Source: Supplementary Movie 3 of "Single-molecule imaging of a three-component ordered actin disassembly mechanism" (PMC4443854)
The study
The authors use multi-wavelength TIRF microscopy of purified proteins, with no cells, to examine how mammalian Cofilin-1 (Cof1), Coronin-1B (Cor1B) and AIP1 act on actin filaments.

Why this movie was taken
It compares labelled Cof1 on filaments with and without the other two proteins. Rabbit muscle actin (10% Oregon Green-labelled, green) was preassembled into filaments about 10-15 µm long, tethered to the coverslip by biotin-streptavidin; the solution was then replaced with the protein mixture. Green reports actin, red reports Cy3-Cof1; Cor1B and AIP1 are unlabelled and not visible. The file opens with a title card naming four panels, left to right: Cy3-Cof1; Cy3-Cof1 + Cor1B; Cy3-Cof1 + AIP1; Cy3-Cof1 + Cor1B + AIP1. The printed clock (apparently min:s) reads 04:59 at the end. The two right panels are black in the last frame; whether their recordings simply ended earlier is not stated. Frame interval and protein concentrations for this movie are not stated. Scale bar 5 µm.

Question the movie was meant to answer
Do Cor1B and AIP1, separately or together, affect Cy3-Cof1 on the filaments and the filaments themselves, and if so how?

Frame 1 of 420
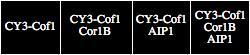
The system is a reconstituted piece of the actin turnover machinery: preassembled filaments of rabbit muscle actin held to glass, and three proteins that in cells help take such filaments apart. From other work, Cofilin-1 binds cooperatively along the sides of filaments, favours ADP-actin over newly polymerised ATP or ADP-Pi subunits, and tightens the helical twist. Filaments tend to break where cofilin-decorated and bare stretches meet, so sparse decoration can sever well while full decoration can leave a filament fairly stable. Coronins also bind filament sides and, depending on isoform and nucleotide state, can hinder or promote cofilin binding; AIP1 acts on cofilin-decorated actin and speeds its disassembly.

The four mixtures separate these contributions: Cof1 alone, with Cor1B, with AIP1, and with both. Cy3-Cof1 will report when and where cofilin loads, and the Oregon Green actin will report whether the filament beneath it survives, breaks or shortens. Cor1B and AIP1 are unlabelled, so their actions must be inferred by comparing panels.

This frame is only the title card naming those conditions. No filament or cofilin is shown yet, so it says nothing about starting decoration, filament length or breakage.

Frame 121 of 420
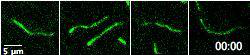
At clock zero the actin filaments are still long and mostly continuous in all four mixtures, and none carries a clear Cy3-Cof1 signal. Cofilin has therefore not yet loaded to a detectable level, which is expected if cooperative binding has to begin at scattered sites and then spread. This is the baseline for each condition: the main filaments measure roughly 10 µm or more, as prepared, with some short pieces already present in the Cor1B and AIP1 mixtures. Those pieces cannot be credited to the added proteins.

Actin signal is uneven along the filaments. The Cof1-alone filament has a stronger and a weaker half, probably from overlapping filaments, sparse labelling or differing height above the glass. The AIP1 filament has a faint stretch near one end, which could be poorly labelled or an existing break. The filament with all three proteins is dim and curved and runs out of view, so its full length is unknown. Later losses must be judged against these starting differences.

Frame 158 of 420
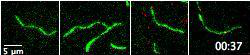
The filaments are still intact in all four mixtures after 37 seconds, and cofilin is only starting to appear. They bend and swing on their tethers without breaking. The largest shift comes between about 18 and 25 seconds, when the Cof1-alone filament takes a new wavy shape and a filament end in the Cor1B mixture swings across to meet its neighbour. Because separate mixtures move at about the same time, the protein solution is probably flowing in then.

Scattered Cy3-Cof1 specks follow in the AIP1 mixture, mostly beside the filament, so they look like arriving or glass-bound cofilin rather than decoration. With all three proteins, faint Cy3-Cof1 points lie on the filament at 37 seconds, possibly the first binding sites; one time point cannot establish that.

The faint end of the AIP1 filament was not a break, since it now moves as one continuous piece. The Cof1-alone filament has also become more even, which favours height or overlap over sparse labelling.

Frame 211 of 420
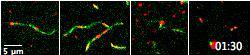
With all three proteins, the filament loads cofilin and comes apart within seconds. The faint Cy3-Cof1 points of 37 s become two neighbouring patches, and a gap opens between them by 0:41, so they probably were early binding sites. One arm is decorated by 0:46, while the other stays mostly bare until about 1:03. The middle is gone by 0:55 and the decorated remnants have shrunk almost to specks by 1:30. Severing followed by end loss or further cutting would explain this; drifting fragments may contribute.

With AIP1, a small cofilin patch sits mid-filament from 0:41 to about 0:52, then fades, and the filament parts at that place by about 1:02. One arm then vanishes within two seconds near 1:30, too abruptly for loss from an end alone. AIP1 thus seems to promote breakage where cofilin is sparse.

With Cor1B, patches appear from 0:52 and extend while the filaments stay intact; a short decorated fragment lands beside them at 1:16. Cofilin alone forms fewer patches. Cor1B thus seems to favour spreading, AIP1 dismantling. Unbound cofilin was visible by 0:37 with AIP1 but only from about 0:45-0:57 in the two mixtures without it, so earlier arrival explains part of the head start.

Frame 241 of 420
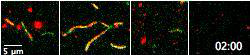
Cofilin alone now severs its filament, and it does so where decorated actin meets bare actin. The decorated end breaks off by 1:35 and pivots, apparently on a tether. A second cut follows by 1:37 beside the mid-filament Cy3-Cof1 patch, leaving that patch at or close to the new end of the middle piece and a bare fragment beyond it. This fits the known weakness of cofilin boundaries. The pieces persist as short rods, so breakage alone does not require AIP1, whose distinguishing effects look more like earlier breaking and loss of the fragments.

With Cor1B, the patches lengthen and merge until Cy3-Cof1 covers most of the filaments by 2:00. They still hold together, although one stretch of the upper filament near the crossing has grown dim. Near-continuous decoration probably leaves fewer vulnerable boundaries.

With AIP1, the remnants dwindle to one short, faint, sparsely decorated piece. With all three proteins, two fixed specks mark the last remnants from about 1:40; they last until about 1:56 and are gone by 2:00.

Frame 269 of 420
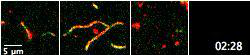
Without AIP1, cofilin now fills in along actin more than it cuts. In the Cof1-alone mixture, Cy3-Cof1 patches on the middle piece grow toward each other between 2:05 and 2:28, until only a short bare stretch remains. This is what cooperative binding predicts, with new cofilin favouring sites next to bound cofilin. The piece bends and pivots but does not break, so a decoration boundary is a weak point, not a guaranteed cut. The smaller fragment beyond it carries a small but clear cofilin patch at its outer tip, while the rest of it stays bare.

With Cor1B, cofilin extends into the formerly bare region where the filaments cross, and the filaments survive. The dim stretch of the upper one regains some signal from about 2:14, so uneven signal or height is likelier there than a break.

With AIP1, the last remnant swings, then fades to specks by 2:28; detachment could contribute. The three-protein panel loses even its background by 2:19, so it gives no further information.

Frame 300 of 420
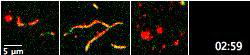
Cofilin alone makes no convincing new cut here; its pieces persist as rods and slowly gain cofilin, which suggests that severing outpaces depolymerisation. The middle piece still has a poorly decorated stretch linking two Cy3-Cof1 patches. At about 2:57 the decorated end severed earlier swings in and lies across the smaller patch, giving an L shape. The link is faint but visible at 2:57-2:58 and lost at 2:59, which overlap or a change of height explains as well as a break would. The smaller fragment acquires cofilin at its inner end from about 2:43, in addition to its outer tip, with bare actin between, so a bare segment flanked by decoration can survive there too.

With Cor1B, the filaments stay continuous and heavily decorated, while the upper one's end farthest from the crossing remains poorly decorated. A boundary has thus survived there too, so Cor1B's apparent protection may not come only from having fewer boundaries.

With AIP1, only transient cofilin blobs remain, with no recognisable filament beneath them.

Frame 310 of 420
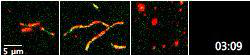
Pieces cut by cofilin alone remain stable but mobile. The decorated rods swing across each other, lying almost in line at 3:02 and 3:07 and separating side by side at 3:09. By then one rod lies beside the middle piece, whose two Cy3-Cof1 patches are still joined by a short actin-rich, poorly decorated stretch. The separate rod is probably the end severed earlier, so the dim link of 2:59 was overlap or changing height. This stretch has lasted at least 40 s between two boundaries, again showing that a boundary raises the chance of severing without making it immediate.

The smaller fragment still carries cofilin at both ends, with its middle mostly bare.

With Cor1B, the filaments stay continuous and the poorly decorated end persists. With AIP1, large cofilin blobs come and go within seconds, probably drifting aggregates; no filament returns.

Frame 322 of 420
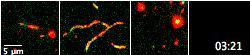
The end cut earlier from the Cof1-alone filament now leaves. The heavily decorated rod pulls away from the middle piece at 3:11, drifts to the edge of the field by 3:15 and is gone by 3:17. This confirms that it was a separate piece. Its loss is detachment rather than depolymerisation, so disappearance alone cannot prove disassembly in any mixture. The middle piece keeps its two Cy3-Cof1 patches and the poorly decorated stretch between them. The smaller fragment looks shorter from 3:17, but swinging or a fresh cut could explain that, and a cofilin blob then obscures its outer end.

That blob shows that large cofilin clusters also form without AIP1, so those in the AIP1 mixture are not specific to AIP1. The brightest there have a core in both channels, which could be trapped actin or bleed-through.

With Cor1B, the decorated filaments persist. A faint interruption near the crossing at 3:21 is only a candidate break.

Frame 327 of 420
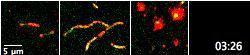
With Cor1B, a heavily decorated filament may now be breaking. A gap appears in the lower filament from 3:24, just beyond a strongly decorated patch, and the signal there drops to about a quarter of its neighbours through 3:26. Cy3-Cof1 covered this stretch on both sides beforehand, so any decoration boundary must have been too small to resolve. The halves stay aligned, as tethered pieces would. The actin signal also steps down at this site, so two overlapping filaments could instead be parting. The fainter interruption near the crossing closes by 3:22 and was not a break.

In the Cof1-alone mixture, the drifting cluster clears and the smaller fragment reappears with Cy3-Cof1 at both ends and a thin, mostly bare actin link between them, so its apparent shortening was probably swinging or masking. The middle piece keeps its two patches, with the link between them faint at 3:24 but visible again by 3:26.

With AIP1, no filament returns. At 3:22 one mobile cluster shows strong actin signal offset from weak Cy3-Cof1, which favours real actin content, although movement between the two channels' exposures could also explain it.

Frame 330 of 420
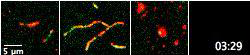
The gap in the lower Cor1B filament stays open over these three seconds, at a quarter to a third of the neighbouring signal, while its two decorated halves hold their places. A cut with both pieces still tethered is now the likeliest reading, though parting of overlapping filaments remains possible. The upper filament's poorly decorated end persists, showing that partial decoration can endure in this mixture.

With cofilin alone, no new cut is established. The link between the two patches of the middle piece fades at 3:28 and returns at 3:29. The smaller fragment pivots as a unit, its mostly bare actin still joining two Cy3-Cof1-marked ends, so the link still holds mechanically.

With AIP1, cofilin clusters continue to pass through without any filament returning. A large one keeps a compact actin-channel core as it moves, and another at 3:29 has its core off-centre. This modestly favours trapped actin over bleed-through, though motion between exposures could also offset the channels.

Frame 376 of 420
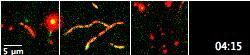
With Cor1B, cofilin fills much of the last poorly decorated end of the upper filament, and the gap in the lower one becomes lasting. Cy3-Cof1 relative to actin rises unevenly at that end from about 3:44, approaching that of its neighbours by 4:15. Partial decoration there was therefore a slow stage of loading, probably by cooperative spread. The lower filament's gap refills partly between 3:31 and 3:36, then stays dark, about half a micrometre wide, apart from a brief partial return near 3:57. Its heavily decorated halves do not shorten visibly, so a probable cut in dense cofilin leaves stable, tethered pieces, unlike the rapid loss with AIP1.

With cofilin alone, the middle piece swings as a single decorated rod, and its once bare link is mostly decorated or no longer resolvable. The smaller fragment still joins two Cy3-Cof1-marked ends through mostly bare actin. A decorated rod drifts past between about 3:45 and 4:06, briefly touching it, which shows that such pieces also survive untethered. A very bright cluster then covers one end; its centred actin-channel core could be bleed-through or trapped actin.

With AIP1, some clusters stay put, probably stuck to glass, and no filament returns.

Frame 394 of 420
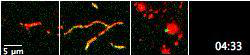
In the Cof1-alone mixture, cofilin-decorated pieces move but do not convincingly break. At 4:16-4:17, as the large cluster leaves, the smaller fragment swings about its anchored end, so that it now points away from the middle piece with its mostly bare link still joining two marked ends. Collision with the cluster or local flow could have pushed it. The link is hard to see at 4:33, when swinging out of the TIRF field or a break are both possible. The middle piece pivots about one end as a single, almost fully decorated rod without steadily shortening, so severing has left a durable product.

With Cor1B, the lower filament's gap stays open throughout, its halves still aligned and unshortened. The upper filament's arm far from the crossing remains somewhat less decorated than the crossing, most clearly at 4:18-4:21 and 4:33, so its filling is still uneven or fluctuating.

With AIP1, no filament returns. A large cofilin cluster arrives at 4:33 with an actin-channel spot at its edge, either attached actin or motion between exposures.

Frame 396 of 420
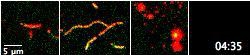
Cofilin-decorated actin holds its form without AIP1, and the smaller Cof1-alone fragment was probably not cut at 4:33: its thin, poorly decorated link is visible again at 4:34–4:35, reaching toward a distal Cy3-Cof1-marked end. The middle piece keeps its length, so the short decorated rod beside it at 4:35 more likely drifted or swung in than broke off.

With Cor1B, the lower filament's gap remains open while its halves stay in place, and the upper filament stays continuous. The Cy3-Cof1-to-actin balance jumps briefly at the crossing at 4:34, while the short separate fragment hardly changes, so this is not a fluctuation shared by the whole field. One second cannot show whether it is passing cofilin, binding or local noise.

With AIP1, the actin-channel spot at the cluster's edge lies inside it by 4:34 and stays there as the cluster slows. This favours an offset from motion between exposures over actin attached at the edge, but trapped actin and bleed-through both remain possible. A second cluster comes to lie against it, without established fusion, and no filament returns.

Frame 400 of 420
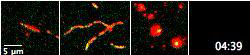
Cofilin-decorated actin shows no new break for another four seconds without AIP1. In the Cof1-alone mixture, the middle piece bends at 4:36, then straightens and pivots with its poorly decorated end roughly in place and its length unchanged, so it still behaves as one rod. The short decorated rod beside it is gone by 4:36, which fits a drifting piece better than a newly cut one. The smaller fragment's link is visible again at 4:36, then fades in and out.

With Cor1B, the upper filament remains continuous and the lower one's gap stays open, shallower at 4:38 but not bridged. Extra Cy3-Cof1 at the crossing at 4:39 could be a passing cofilin cluster; one time point cannot show new binding.

With AIP1, the touching clusters separate at 4:36 and one is gone by 4:37, so they had not fused. The other stays put and keeps a near-centred actin-channel core, while the mobile ones, including a newcomer at 4:39, have offset cores. That supports motion between exposures as the cause of the offset, but does not separate trapped actin from bleed-through.

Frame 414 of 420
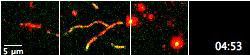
Cofilin-decorated actin survives another 14 seconds without AIP1, with no new cut. In the Cof1-alone mixture, the middle piece pivots while keeping its length. The smaller fragment, briefly faint and kinked at 4:44–4:46, returns to its earlier line, so thermal swinging explains it better than severing.

With Cor1B, the extra Cy3-Cof1 at the crossing is gone by 4:41, so it was probably a passing cluster. The upper filament stays continuous, and the lower one's gap persists between halves that neither shorten nor drift. The upper one's end farthest from the crossing stays relatively actin-rich from 4:44 while the crossing region stays cofilin-rich. A contrast within one image is hard to explain by a shared fluctuation in signal, so decoration there is probably truly uneven.

With AIP1, the mobile cluster's actin-channel core trails its movement until 4:41, whereas the stationary cluster's core remains nearly centred, further favouring motion between exposures. A large cluster later straddles the panel border, so its mixture is uncertain. No filament returns.

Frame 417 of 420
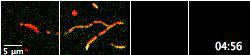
Cofilin-decorated actin persists without AIP1, while the AIP1 record stops rather than showing a final disassembly step. Its stationary and mobile clusters vanish at 4:56 together with the background, and no binding or depolymerisation could cause that. The large cluster on the panel border disappears at the same moment, on both sides, so it probably belonged to the AIP1 mixture. The actin loss there was already complete by 2:28.

With cofilin alone, the middle piece bends and straightens. Its weakly decorated end looks separate at 4:54, continuous at 4:55 and separate again at 4:56, which fits a flexible, dimly labelled stretch better than a cut. The smaller fragment keeps both Cy3-Cof1-marked ends, with a faint link.

With Cor1B, a cofilin cluster passes the lower filament at 4:54, when its gap looks narrower; the gap is fully dark again at 4:55–4:56, its halves still aligned. The upper filament's far end stays richer in actin relative to cofilin than the crossing, so decoration remains uneven.

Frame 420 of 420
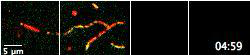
Cofilin-decorated actin survives to the end without AIP1. In the Cof1-alone mixture, the middle piece straightens, bends and straightens again at similar length, its weak-end gap nearly closing at 4:58. The smaller fragment's link also reappears then, so neither looks newly cut.

With Cor1B, the lower filament's gap is still open at 4:57–4:58 and only partly filled at 4:59. A gap lasting about 80 s favours a cut between tethered halves, but parting of overlapping filaments is not excluded. The upper filament's far arm stays more actin-rich than the crossing, so decoration is probably uneven, though the signal fluctuates.

Across the movie, Cof1 alone loads slowly and cuts into durable pieces, Cor1B gives fuller decoration with one probable late cut and little loss of actin, and AIP1 removes sparsely decorated actin. Both together load and dismantle fastest, as if Cor1B recruits cofilin and AIP1 acts on the decorated actin. That division of labour is inferred from one field per mixture, where detachment can mimic disassembly and cofilin did not reach all mixtures at the same time.

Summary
Purified cofilin loads slowly onto tethered actin filaments and cuts them, while its two partners change how fully it loads and what becomes of the actin. At clock zero no filament carried clear Cy3-Cof1. With Cof1 alone, patches formed at a few sites, and cuts by 1:35 and 1:37 fell at or beside decorated regions, consistent with weak boundaries between decorated and bare actin. Patches then spread, probably cooperatively. One rod drifted off at 3:11–3:17, while the others persisted to 4:59. With Cor1B, patches appeared from 0:52 and covered most of the filaments by 2:00. A gap opened in the lower filament from 3:24 and lasted, with brief partial refilling, to the end, probably a cut whose tethered halves stayed in place. With AIP1, the filament parted by about 1:02 at a spot that had carried a small cofilin patch, and its remnant was reduced to specks by 2:28. With both partners, a gap opened between two young cofilin patches by 0:41, the middle was gone by 0:55, and the last fixed specks disappeared between about 1:56 and 2:00.

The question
The movie answers partly: both proteins appear to matter, in different ways. Cor1B increased Cy3-Cof1 coverage with little loss of actin, though one filament probably broke late (frames 241–420). AIP1 did not visibly increase coverage but was followed by earlier breakage and loss of actin (frames 211–269). Together they gave the fastest loading and loss (frames 158–241), suggesting that Cor1B promotes cofilin loading and AIP1 dismantles the decorated actin, in line with the ordered pathway described in a later review (PMC10638096). Here this mechanism is inferred, because neither partner is visible, there is one field per mixture, starting filaments differed, and detachment can mimic disassembly. Unbound cofilin also appeared earlier with AIP1 (by 0:37) than in the mixtures without it (about 0:45–0:57), so clock times overstate some differences; the few seconds from first binding to breakage with both partners do not depend on that. The late black panels are not evidence of disassembly.

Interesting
1. Poorly decorated links between cofilin patches lasted tens of seconds or longer with Cof1 alone (frames 269–327), despite bending. Boundaries may need a rare event, strain or a minimum patch size to break, and in other work the pointed-end side of a cluster severs more readily than the barbed-end side (PMC7961102). Moderate confidence; test by measuring boundary lifetimes on filaments of known polarity under controlled flow and tethering.

2. With Cor1B, the probable late break fell in actin that was already heavily decorated, where the actin signal steps down along the filament (frames 325–420). Tiny undecorated gaps, tether strain or light damage might cut there, or two overlapping filaments might have parted. The lasting gap is clear, its cause is not; test with more filaments, lower light, varied tether density and labelled Cor1B. In the companion movie with labelled Cor1B, the region that filled early with cofilin lost Cor1B early, so retained Cor1B could mark late-filling sites.

3. Large Cy3-Cof1 clusters, some with actin-channel cores, were prominent with AIP1 but also occurred with Cof1 alone. They could be cofilin aggregates or assemblies that trap released actin. Low confidence, since bleed-through is possible; test with unlabelled actin, no-actin controls, simultaneous two-channel imaging and pre-spun cofilin.

